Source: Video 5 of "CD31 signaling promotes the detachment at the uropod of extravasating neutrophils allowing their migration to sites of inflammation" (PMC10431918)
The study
The authors ask what CD31 does in neutrophils as they leave blood vessels and move through tissue, using mouse inflammation models, isolated cells and a peptide agonist of CD31.

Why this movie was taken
It belongs to a live two-photon series in the ear skin of anaesthetised Lyz2-GFP mice, comparing IL-1β alone with IL-1β plus the CD31 agonist, at 1 h and 3 h after injection. This one is 3 h after IL-1β injected into the ear pinna. Its caption mentions no agonist, so it is taken as the control for Video 4; a figure legend cites Video 5 ambiguously, so this is not fully certain. Green: GFP in myelomonocytic cells, the brightest being mostly neutrophils. Blue: collagen fibres (second harmonic generation), as stated for the companion movie and figure. The white signal and the round dark area are not explained. Single panel; printed clock runs from 0 to about 18 min 51 s (about 34 distinct frames). Scale bar 100 µm.

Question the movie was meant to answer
How do GFP+ cells in the tissue behave 3 h after IL-1β (whether and how fast they move, how far, and what shape they have), for comparison with agonist-treated mice?

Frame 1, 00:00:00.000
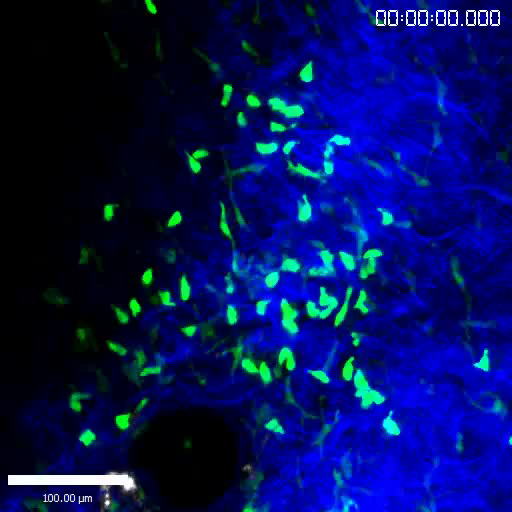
This is inflamed ear dermis, where neutrophils recruited from blood must crawl through a collagen mesh. IL-1β acts mainly on resident and endothelial cells, which in other work respond with adhesion molecules and chemokines that draw neutrophils across venule walls. Once in tissue, neutrophils can move amoeboidly: actin pushes out a leading edge, myosin contraction pulls in the rear, and the cell squeezes through gaps with little reliance on firm adhesion (PMC9072638). CD31, carried by both neutrophils and endothelium, can signal through inhibitory motifs that recruit phosphatases, and may tune adhesion and cytoskeletal turnover. This presumed agonist-free control should show how cells move and shape themselves without added CD31 stimulation.

At 3 h, recruitment is well under way. Some 50 to 60 compact, strongly GFP-positive cells, about 10–20 µm long and probably neutrophils, lie scattered and in small groups among the second-harmonic collagen. Collagen density alone does not set their places: the dense collagen beside the upper group holds almost none, while collagen of similar signal beyond the void holds about a dozen. Many are pear- or wedge-shaped and some bent, suggesting polarisation, though one frame cannot show migration. Dimmer, slender, sometimes branched cells are probably resident macrophages or other low-Lyz2 myeloid cells. Vessels are unlabelled, so the spread suggests, but does not prove, that the bright cells have left them. The collagen-bordered void, about 85 µm wide, may be a hair follicle or gland.

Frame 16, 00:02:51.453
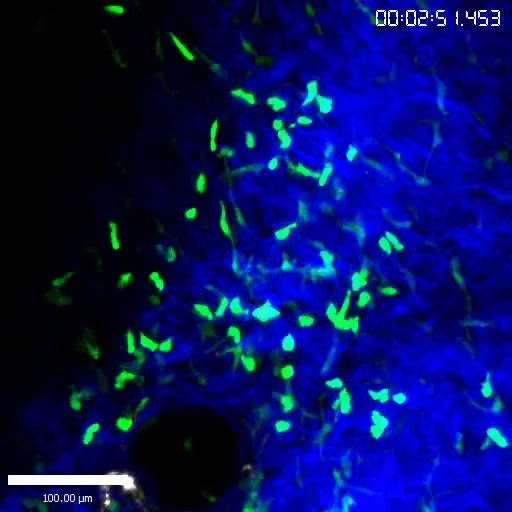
The neutrophils are now visibly crawling: within three minutes most of the bright cells change place while the collagen stays fixed, so this is true migration rather than tissue drift. Speeds vary. One cell entering from the upper edge covers about 40 µm (roughly 14 µm/min) and stretches from a short plug to a thin rod nearly 30 µm long. Another travels about 30 µm, also drawn out, while others advance only 10–20 µm, and one beside the void hardly moves. Such stretching probably reflects cells squeezing along narrow gaps, the front advancing before myosin retracts the rear. One cell turns as it goes, its broad front leading a tapered tail.

Neighbours take different directions, some of them opposite, but the headings are not balanced. Of about 40 cells tracked over this interval, about 30 move with a net component from the upper tissue toward the side where the void lies, and about 10 the other way. A shallow chemoattractant gradient or aligned tissue gaps could bias them in this way. Brief contacts form without one lasting cluster, so no tight attractant focus is apparent. Most of the dim slender and branched cells keep their positions and outlines, supporting their identity as tissue-resident myeloid cells.

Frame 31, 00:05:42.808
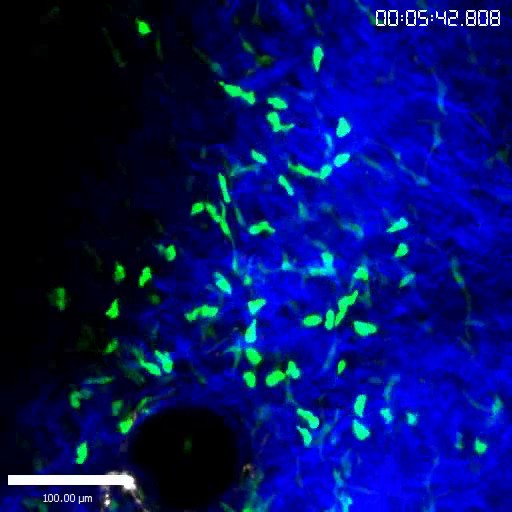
The neutrophils keep crawling, and this interval shows that their clusters are transient. Two touching cells in the upper tissue part in opposite directions, each covering about 25 µm (8–9 µm/min), while a large bright body proves to be at least two overlapping cells that slide apart. The branched group deeper in the collagen also opens into separate cells. In swarming, known from other work, cells pile up around a focus; here they disperse, which argues against a strong local attractant. It does not exclude a broad cue, because about 70% of the moving cells still carry a net component toward the void side.

The rod-shaped cell continues along its own axis and apparently meets a slower neighbour end to end; its rear advances fastest in the last minute, consistent with contraction after extension. Another thin cell covers about 43 µm (15 µm/min) and stays elongated, while some neighbours progress under 10 µm. This cell and a second one converge on a stationary slender cell, perhaps sharing a path of low resistance through the matrix, though direct attraction to it is possible.

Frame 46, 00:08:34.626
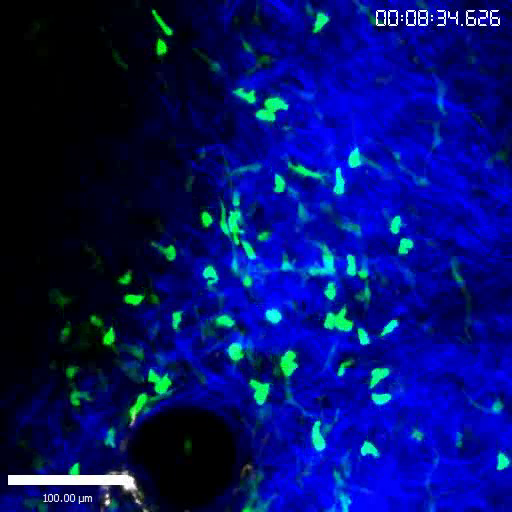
The neutrophils remain motile, but contacts now form as well as break, so dispersal is only half of their behaviour. Above the void, two neighbouring pairs converge and each comes to look like one compact body; cell overlap in depth is likelier than fusion. A third pair nearer the void keeps touching while both members change shape. These remain groups of two or three, with no spreading pile-up, so chance encounters or short-range signals fit better than swarming.

Motility also looks intermittent. One wedge-shaped cell advances about 15 µm, slowing as it rounds up, presumably losing its polarised front. Another stays hooked for about two minutes, possibly bent around an unlabelled obstacle.

At the upper edge, a cell moves about 20 µm inward (7 µm/min) and a thin rod, roughly 25 µm long, follows nearly the same route. Cells also bunch along the stationary slender cell before one rod emerges along its axis. Both suggest shared, low-resistance tracks, though following a cue left by the leader is possible.

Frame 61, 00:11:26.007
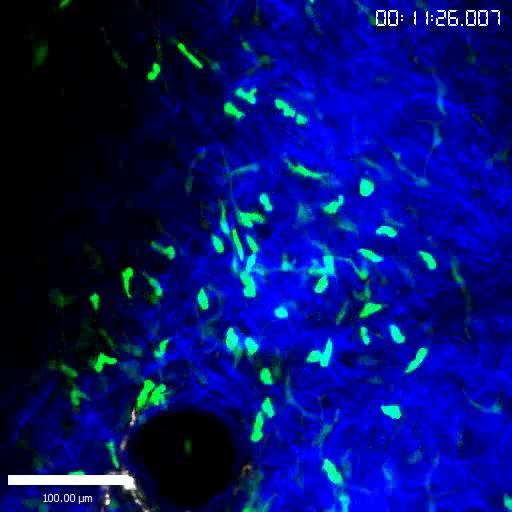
The neutrophils keep crawling, and their close contacts mostly come apart, which separates chance encounter from clustering. Both compact bodies above the void resolve into two cells each, confirming overlap rather than fusion. One member of the first pair moves off to meet another neighbour, while the second pair lines up along the void's edge, its lead cell advancing about 27 µm (9 µm/min). Touching cells in the upper tissue also separate, one creeping about 25 µm away. The pair beside the void instead stays together, elongated side by side, so contact times vary widely.

The rod at the upper edge weakens the leader-cue idea: the cell ahead turns aside, while the rod holds its own axis and passes it, covering about 34 µm (12 µm/min). Along the stationary slender cell, however, another neutrophil advances about 27 µm and a thin rod lies parallel, still favouring a structural track. A hooked cell straightens into an oval and moves about 20 µm, so the hook was a pause, probably ended when the cell committed to one front.

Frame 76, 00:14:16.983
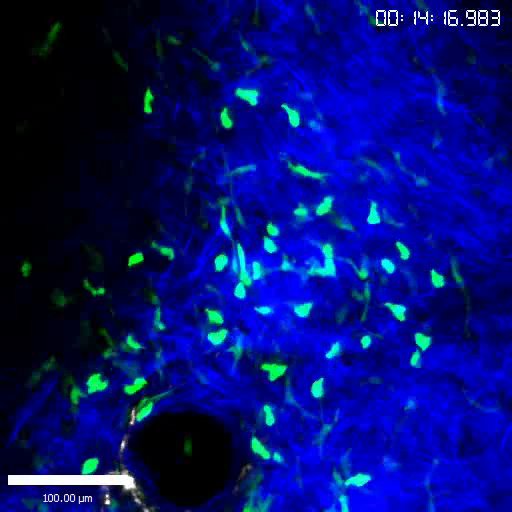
The neutrophils keep cycling between extension and contraction, and one cell at the left shows the cycle clearly: a broad front leads while a thin tail trails, then the tail is drawn in and the cell becomes a compact oval, about 19 µm farther on. This suits front protrusion followed by myosin-driven rear retraction.

The rod at the upper edge is now among the fastest, moving roughly 20 µm/min for over a minute. It then reaches a neighbour, and only one compact body remains there, so overlap or exit in depth hides its fate.

Contacts still turn over: even the long-lasting pair beside the void separates, as does a touching pair deeper in the collagen, while new pairs form. Along the stationary slender cell, one neutrophil leaves the lower end and veers away, and another emerges behind it. The parallel rod slides about 15 µm the same way and then stalls with its tip at that end, strengthening the shared-track idea. Two bright cells fade, either by crawling out of the imaged depth or because that depth itself is drifting slowly, as gradual change in the collagen pattern suggests, so measured paths underestimate true travel.

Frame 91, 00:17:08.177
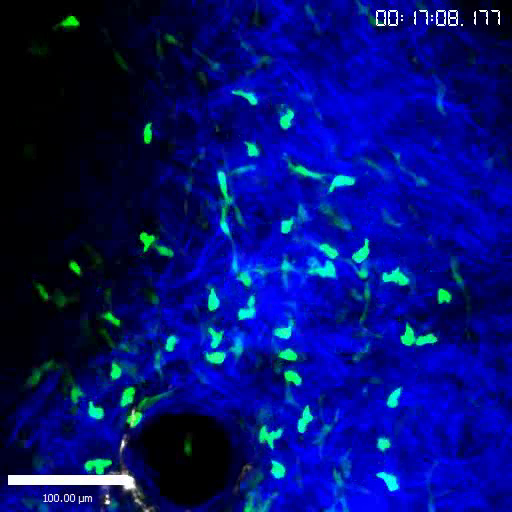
The neutrophils keep migrating at an undiminished pace, and traffic along the stationary slender cell is now clearly two-way. The rod that had stalled at its lower end apparently reverses and glides about 60 µm along the axis to the upper end (just over 20 µm/min), while two other cells trail away below. One cell using the same line in both directions fits a low-resistance path better than a gradient toward the slender cell.

Contacts keep exchanging partners. On the collagen-rich side, one member of a touching pair leaves, covering about 35 µm (12 µm/min), while another neutrophil takes its place. Two bodies above the void each resolve into two cells, again favouring overlap. The reverse happens beside the void, where two neutrophils meet end to end and then overlap as one many-lobed body, so lobes alone do not show competing fronts. On the void's other side, a slow neutrophil changes from a compact to a T-shaped body with no visible partner, so competing fronts are likelier there.

A dim, slender outline near the upper-left corner appears to brighten, compact and move about 20 µm, so low GFP and slenderness alone do not identify a resident cell; neutrophils partly outside the imaged depth can look similar.

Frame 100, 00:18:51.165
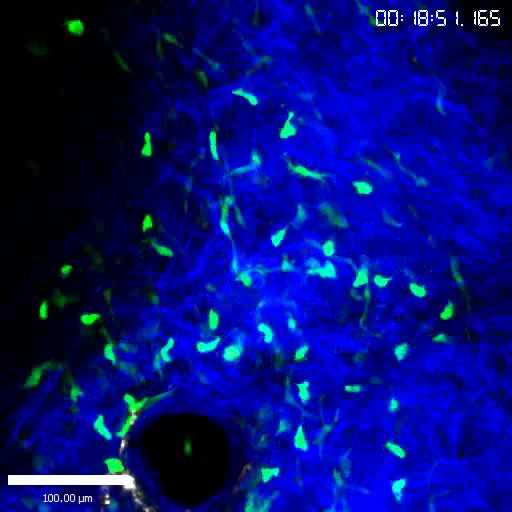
The neutrophils are still migrating as the recording ends, and their directional bias persists: about 17 of 24 tracked movers carry a net component toward the void side. The rod on the slender cell is an exception, keeping its opposite line beyond that cell's upper end and covering about 32 µm (19 µm/min) while remaining thin. The low-resistance route therefore probably extends past the slender cell, so attraction to that cell is less likely.

A lobed neutrophil left of the collagen resolves into one pear shape and leaves its nearly stationary neighbour, and the T-shaped cell beside the void draws in its arms and moves about 13 µm toward the rim, both consistent with one front winning over competitors. The other many-lobed body beside the void separates into its two cells, which both fade from view.

Contacts still dissolve: the touching pair on the collagen-rich side separates to about 30 µm, and a broad body nearby apparently yields two cells. At the void's rim, a neutrophil stretches along the edge, suggesting that it is guided by this tissue boundary.

This presumed control thus shows intermittent, shape-changing and biased motility: mobile cells tracked for at least 4 min averaged about 7 µm/min in the image plane, and selected cells reached about 20 µm/min.

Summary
IL-1β inflammation draws neutrophils into the ear dermis, where they move amoeboidly: in other systems, actin extends the front and myosin retracts the rear. At 0 min, 50–60 compact, strongly GFP-positive cells, probably neutrophils, lie among the collagen. By 2:51 most have moved while the collagen keeps its place; neighbours can head opposite ways, but about three quarters of the movers carry a net component toward the void side, and this bias lasts to the end. By 5:42 several touching cells have separated. At 8:34 pairs converge above the void, and by 11:26 they resolve into separate cells, so contacts turn over without a growing swarm. Around 14:17 one cell trails and then draws in a thin tail, consistent with front extension followed by rear contraction. By 17:08 a rod that had slid down along a stationary slender cell has apparently reversed up it, and it continues beyond that cell's end by 18:51. Many dim, branched cells stay put, as resident myeloid cells would. The void narrows by roughly a fifth and the collagen pattern changes gradually without moving sideways, so slow drift in depth probably contributes to some cells fading.

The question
Largely answered in the image plane. At 3 h after IL-1β, most bright GFP+ cells are motile, with pauses. Across 68 tracks lasting at least 4 min and displaced over 12 µm, mean speed was typically 7 µm/min (middle half about 6–8), net displacement about 40 µm and straightness about 0.75; brief runs reached about 20 µm/min, while some cells hardly moved. About four fifths of these tracks ended toward the void side. Shapes alternate among pears, ovals, lobed, T-shaped or hooked forms and rods up to nearly 30 µm, though some lobed bodies were two overlapping cells. Overlap can swap identities and cells leave the depth, so true values need three-dimensional tracking. The same measurement on the agonist-treated companion movie gave similar speed and a weaker shared direction, but one movie each, with depth drift here, cannot show a CD31 effect. This movie's control status is inferred.

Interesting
1. Most mobile neutrophils share a net direction from the upper tissue toward the void side, while stationary cells and collagen hardly shift. The headings fit one common axis better than convergence on the void. Sure of the bias here, unsure of its cause: a broad chemokine gradient or aligned matrix gaps. In contact dermatitis, neutrophils migrate toward hair follicles (PMC11971313), so a follicle cue is possible. Locate the injection site and follicles, repeat in several ears, and block chemokine receptors.

2. Several neutrophils use one line along a stationary slender cell, and one apparently travels it both ways. It may mark a low-resistance path, perhaps beside a vessel or nerve. Moderately sure of the shared route, unsure of its cause. Label vessels and nerves, then compare tracks there with randomised paths.

3. Bright cells are fewer and more widely spaced at 18:51 than at 0:00, with typical nearest-neighbour distance rising from about 16 to 22 µm, more than random loss alone would give. This could be dispersal from an earlier recruitment site, or uneven exit in depth. They also stay almost absent from the dense collagen beside the upper group yet crawl through equally dense collagen beyond the void, so density alone does not exclude them. Moderately sure of the spacing, unsure of its cause. Count cells through the whole depth, correcting for drift, and label vessels to locate entry sites.

